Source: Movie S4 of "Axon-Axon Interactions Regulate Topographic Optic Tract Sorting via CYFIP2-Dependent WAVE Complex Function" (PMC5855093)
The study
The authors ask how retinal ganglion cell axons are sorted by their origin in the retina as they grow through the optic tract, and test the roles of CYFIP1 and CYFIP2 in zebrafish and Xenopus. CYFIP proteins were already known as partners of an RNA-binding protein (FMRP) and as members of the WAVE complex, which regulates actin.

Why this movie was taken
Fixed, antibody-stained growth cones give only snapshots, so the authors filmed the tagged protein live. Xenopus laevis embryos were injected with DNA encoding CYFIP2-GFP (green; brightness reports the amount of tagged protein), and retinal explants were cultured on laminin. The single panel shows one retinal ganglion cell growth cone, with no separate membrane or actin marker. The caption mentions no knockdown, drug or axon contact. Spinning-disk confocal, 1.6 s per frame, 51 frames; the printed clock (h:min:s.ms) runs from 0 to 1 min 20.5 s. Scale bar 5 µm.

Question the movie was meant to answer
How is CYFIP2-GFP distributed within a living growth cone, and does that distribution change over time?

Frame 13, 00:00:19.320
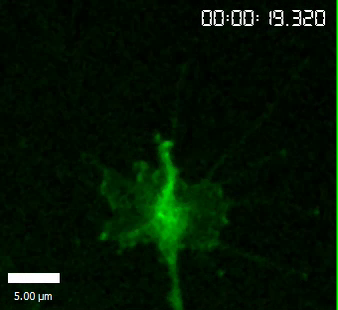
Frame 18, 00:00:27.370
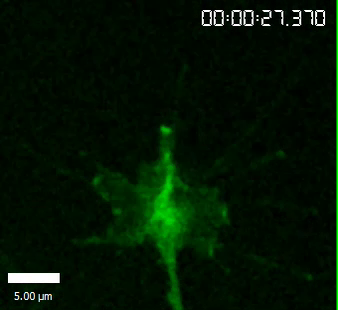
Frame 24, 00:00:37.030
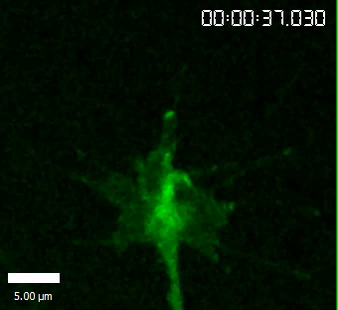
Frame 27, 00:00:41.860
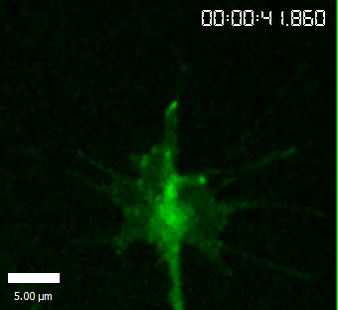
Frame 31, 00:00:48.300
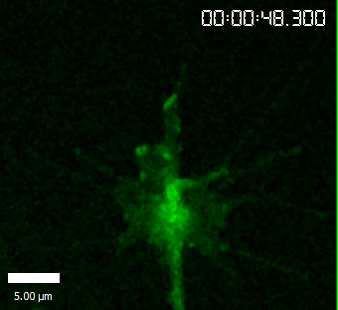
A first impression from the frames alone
The cap is a persistent, self-contained leading edge whose loss accompanies the stall. Seen: from about 13 s a bright bar about as wide as the process sits across its end, perpendicular to growth. It stays brighter than the neck for about 35 s while the tip advances near 0.16 µm/s. It slants from about 40 s, dims from about 45 s as growth slows, and disperses at 50-53 s as growth stops. Inference: this acts like a lamellipodium about 1 µm wide whose WAVE patch sets the width of the strip it builds, and whose loss ends it. The bar outshining the thin neck argues against thickness alone.

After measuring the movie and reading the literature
Bright CYFIP2 bar leads a growing strip
In one filmed nerve growth cone, a bright bar of the actin-regulating protein CYFIP2 rides on the front of a narrow growing strip and fades at about the time the strip slows and stops, much as the same paper already reports for other protruding edges and filopodium tips.

First, what is missing. This movie has one colour and one growth cone, so a volume marker, an actin marker, inhibition of Rac or Arp2/3, and a lead-lag study across cells could not be run. The one available test of graded coupling went against the claim.

Growth cones advance by pushing out thin sheets and fine spikes, and the WAVE complex, of which CYFIP2 is a member, switches on branched actin at protruding edges. Is the bright bar on the forward process a self-contained leading edge whose loss ends growth?

The bar is real, in one event. It forms across the end of the process at about 16-18 s, later than first stated, and leaves behind a bright spot that never moves. It is 3 to 5 times brighter than the strip behind it in frames 17-25 while the strip advances at about 0.15 µm/s. It slants from about 40 s. Advance slows at about 45 s and ends at about 51 s; the cap dims at about 45 s and again at 50-52 s. Bleaching does not explain this.

Over the whole episode brightness and speed correlate (0.95), but before the slowdown they do not (0.16), so one shared transition is shown, with its order unresolved. The front moved fast while the bar was still forming, box signal later fell by over a third without slowing, and part of the cap remained while speed had halved. The strip is wider than the cap.

Nor is the cap unique: 3 of 3 tracked processes carried a fading cap. A matching slowdown is seen in 2 of 3; the right one is unclear and may have kept moving. Elsewhere on the periphery faster-protruding edge is brighter (r = 0.29), but dividing by the signal just behind leaves 0.08, so thickness is not excluded. In Figure 7B, CYFIP2 lacking its WAVE-binding end fails to decorate the edge, which argues against volume alone.

The paper covers most of this. It cites this movie for accumulations at leading edges, Figure 4B shows a similar bar becoming a filopodium tip, and the text says the protein disperses before filopodia retract. Other work links WAVE enrichment to edge velocity, and ENA and VASP were tested this way in the same neurons, with coupling in only a minority of filopodia.

Best reading: an ordinary WAVE-type leading edge on a narrow veil growing along an existing filopodium. Cause, width-setting and self-containment are untested. What remains new is small: the timing in one strip.

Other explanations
1. Thickness, ruffle or focus change (about 15%). For: no volume marker; rim/inner ratio r = 0.08. Against: cap 3-5 times the neck for 9 consecutive frames at steady speed; ΔCTD-GFP lacks peripheral accumulation.
2. Cap converts into a filopodium-tip or shaft complex (about 30%, compatible with the best explanation). For: slants onto the filopodium line by 40 s, later axial streak; Figure 4B goes bar, tip spot, filopodium tip. Against: it dims and does not travel out as a bright spot.
3. Cap loss follows from the stall, or both share a cause, and loss is not what stops growth. Cannot be separated from loss-first: lag within 1-2 frames, one event; no preference given.
4. Patch width sets strip width (about 10%). For: cap narrows as the strip tapers. Against: strip is wider than cap, and a narrowing membrane would narrow the cap passively.
5. Bleaching or display drift (under 2%): shaft and background steady.

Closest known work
NEAREST: PMC5855093 (source, opened): same protein, cell and movie; reports edge bars and loss before filopodium retraction. Left as new: only the timing in one narrow strip, constant speed despite falling cap signal, then joint loss.
PMC8185649 (opened in passages): WAVE complex forms linear patterns at lamellipodium edges, enrichment correlates with edge velocity (rho 0.61 in the displayed cell), positive feedback recruits it, actin force strips it off, self-straightening proposed. Differs: neutrophil-like and endothelial cells, not a 1 µm growth-cone strip.
PMC5626553 (opened in passages): Xenopus retinal growth cones, ENA and VASP tip signal cross-correlated with tip movement; positive in 14 of 46 (ENA) and 9 of 76 (VASP) filopodia, so coupling is often absent. Different protein and structure.
PMC5461030 (opened in passages): WASP and SCAR complex in linear arcs in neutrophil pseudopods; not narrow strips.
PMC8364238 (opened in passages): in root hairs the WAVE subunit BRK1 fades before or as rapid growth proceeds, the opposite timing.
PMC11006392, PMC7407199, PMC4165403: abstract openings only.

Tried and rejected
First automatic tip tracker jumped back to the stationary spot from frame 22; replaced by a seeded track and a width-based front. First edge test with a mean rim ratio gave r = -0.19 in the periphery and -0.16 at the visible cap, failing its positive control, so it was set aside; the profile-maximum version recovered the cap (r = 0.38) and is used, though its ratio form stays weak (0.11 and 0.08). Right-process tracking after frame 31 is ambiguous, so no stall time is claimed. Lead-lag ordering rejected as unresolved. Cap width as the setter of strip width rejected as not shown.

